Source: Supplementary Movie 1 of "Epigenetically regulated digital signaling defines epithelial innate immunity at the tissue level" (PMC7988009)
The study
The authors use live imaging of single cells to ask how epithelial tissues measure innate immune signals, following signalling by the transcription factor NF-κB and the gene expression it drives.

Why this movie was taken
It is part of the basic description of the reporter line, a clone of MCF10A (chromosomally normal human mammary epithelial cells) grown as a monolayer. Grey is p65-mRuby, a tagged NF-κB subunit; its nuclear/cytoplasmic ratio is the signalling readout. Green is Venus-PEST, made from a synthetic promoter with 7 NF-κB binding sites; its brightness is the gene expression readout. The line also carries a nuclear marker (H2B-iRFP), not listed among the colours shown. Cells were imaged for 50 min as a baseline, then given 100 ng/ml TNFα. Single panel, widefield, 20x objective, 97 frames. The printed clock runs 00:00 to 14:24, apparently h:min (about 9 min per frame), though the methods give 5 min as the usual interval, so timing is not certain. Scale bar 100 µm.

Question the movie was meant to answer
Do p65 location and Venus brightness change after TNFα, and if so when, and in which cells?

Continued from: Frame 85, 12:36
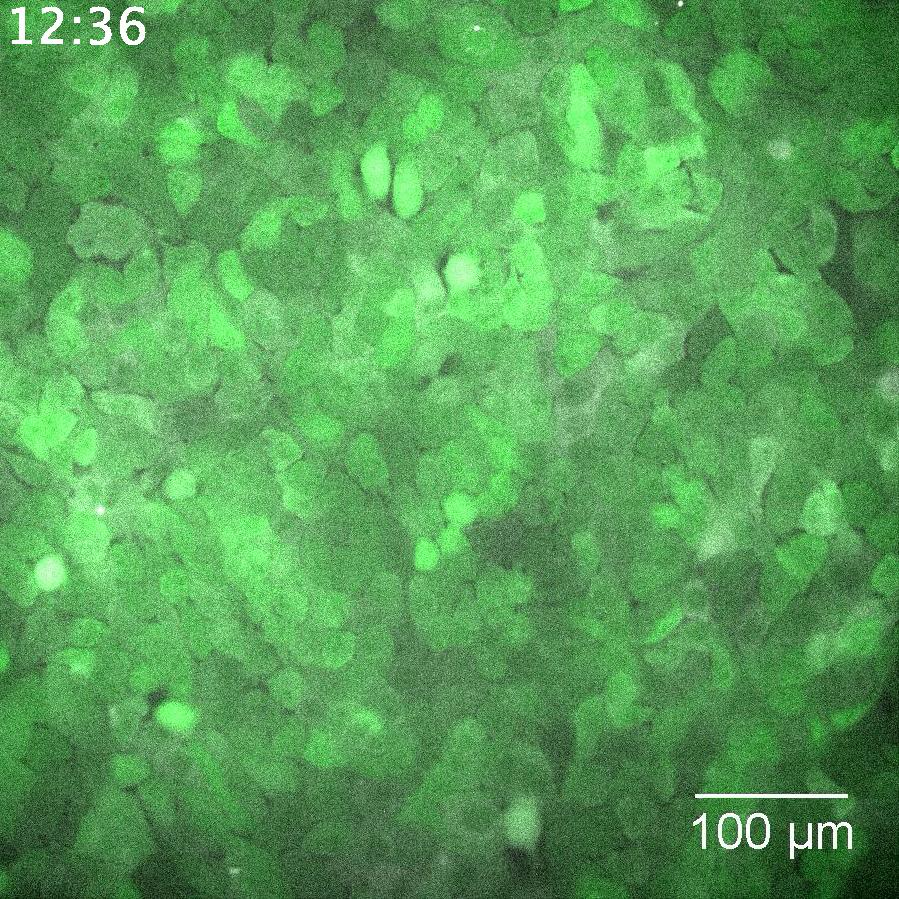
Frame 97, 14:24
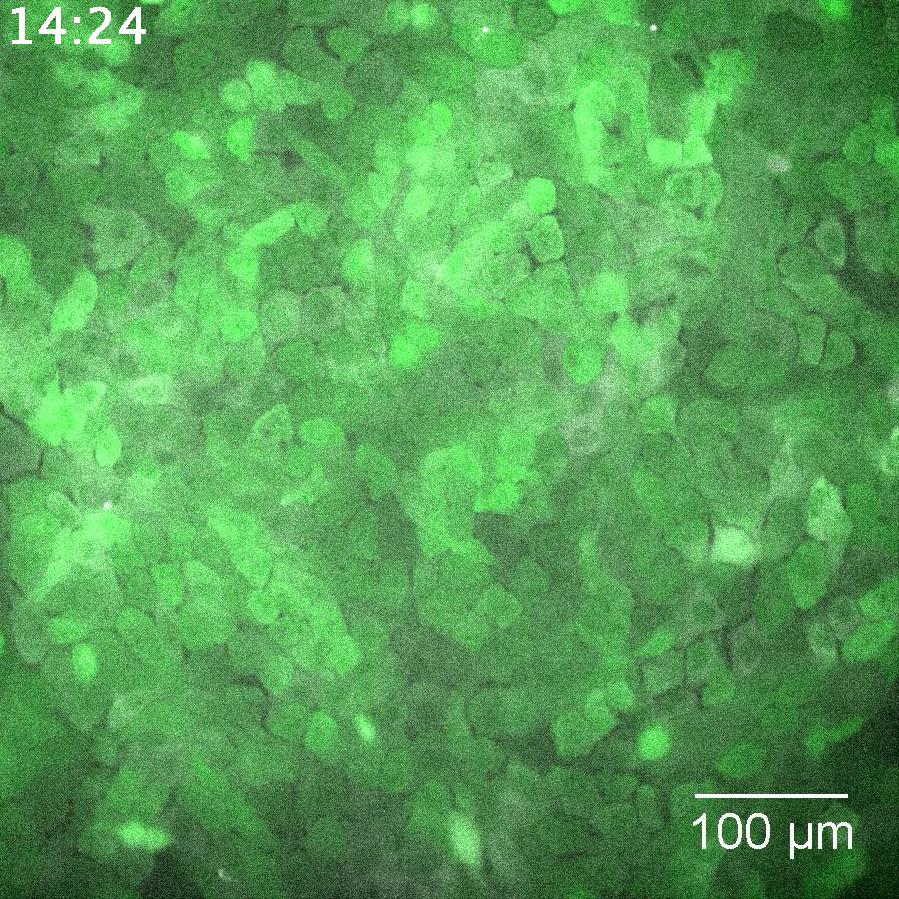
The epithelium is still holding its NF-κB output about 13.5 h after TNFα. Venus is now close to flat, gaining only 2 to 3% since 12:36 and standing about five times its starting level, so synthesis is roughly offsetting PEST-driven loss and dilution through growth and division. p65-mRuby shows no synchronous re-entry, and dark nuclei are still visible in p65-rich cells, but low or asynchronous activity could be sustaining the promoter. The p65-rich cluster right of centre is average or slightly low in Venus.

Mitosis is again the fastest process. Just above that cluster, three neighbours have rounded by 13:12, pulling back around a shared gap; two are pairs by 13:48 and the third by 13:57, and their spreading nearly closes the gap by 14:24. A similar group at upper left rounds together and divides between 13:48 and 14:06. Such local synchrony may reflect recent common ancestry. The closing gap fits temporary mitotic retraction rather than lasting loss of adhesion.

Overall, the movie shows one near-synchronous p65 pulse, followed by delayed, uneven and much longer-lasting Venus expression.

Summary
Resting MCF10A cells keep p65-mRuby cytoplasmic, as the dark nuclei at 00:00 show. In other work, IκB holds it there until TNFα triggers IκBα degradation, and resynthesised IκBα then removes p65 from the nucleus. The monolayer behaves as this loop predicts. p65 is still mostly cytoplasmic at 00:54, fills essentially every resolvable nucleus by 01:03 and peaks at 01:12. It is leaving by 01:21 and half gone by about 01:35, while a slower minority still has bright nuclei at 02:06. By 02:24 to 02:42 most nuclei are back near their resting contrast.

Venus is just above baseline at 02:06, rises broadly from about 02:24, as p65 finishes leaving, and is a third higher by 03:00, as expected from delayed synthesis and maturation. It climbs fastest between 03:54 and 05:24, then ever more slowly, and approaches a plateau by 12:36 to 14:24. Because PEST speeds Venus loss, production probably continues, through low nuclear p65, asynchronous pulses or lasting mRNA. Cells divide throughout. Rounding and re-spreading briefly change their brightness and open gaps, so flat cells are the safer evidence of promoter output.

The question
Both readouts change after TNFα. p65 enters essentially all resolvable nuclei between 00:54 and 01:03, within about 15 min of the stated addition, and mostly exits by 02:24. Venus follows, rising broadly from about 02:24 across most flat cells, but by unequal amounts. Compare 00:54, 01:12 and 02:24 for p65, and 01:39, 03:00, 07:12, 10:48 and 14:24 for Venus.

The movie answers clearly for the first p65 pulse, the delayed Venus rise and the absence of a second synchronous pulse. It answers only partly for weak later p65 activity and for which cells respond most, because cells overlap and are not tracked. This movie has no untreated panel, but in Supplementary Movie 2 the untreated panel stays dim while its TNFα panel brightens severalfold, so the Venus rise is a response to ligand. Absolute times depend on the printed clock.

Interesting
First, abundant p65 does not bring more Venus. A p65-rich cluster right of centre holds average Venus for most of the movie and about a tenth less from 10:48 to 12:36; it looks Venus-poor mainly because bright p65 greys it. Across the field, nuclear p65 at the peak also shows no relation to local Venus at 03:36, though cells were compared by place and not tracked. Limiting promoter response or reporter copy state could explain it. I am moderately confident. Tracked cells with RNA FISH for reporter and endogenous targets would test this.

Second, some cells terminate late, such as the isolated upper-left cell, bright at 02:06 and dark only by about 03:36. Its p65 then becomes nearly even across the cell from 04:48 and a darker nucleus returns by 11:42, which may be weak asynchronous re-entry. In TNFα-treated mouse fibroblasts, p65 cycles continue in single cells and lose synchrony (PMC2747007). The delay is clear; re-entry is a guess from one cell, and its Venus stays near average. Tracking with H2B-iRFP would show how common this is, and an IκBα reporter would test the mechanism.

Third, neighbours often round and divide nearly together, including in Venus-bright patches. Shared ancestry or local crowding could synchronise them. I am fairly sure of the clusters, but chance is not excluded. Lineage tracking, randomised spatial statistics and untreated controls would test this and any TNFα effect.

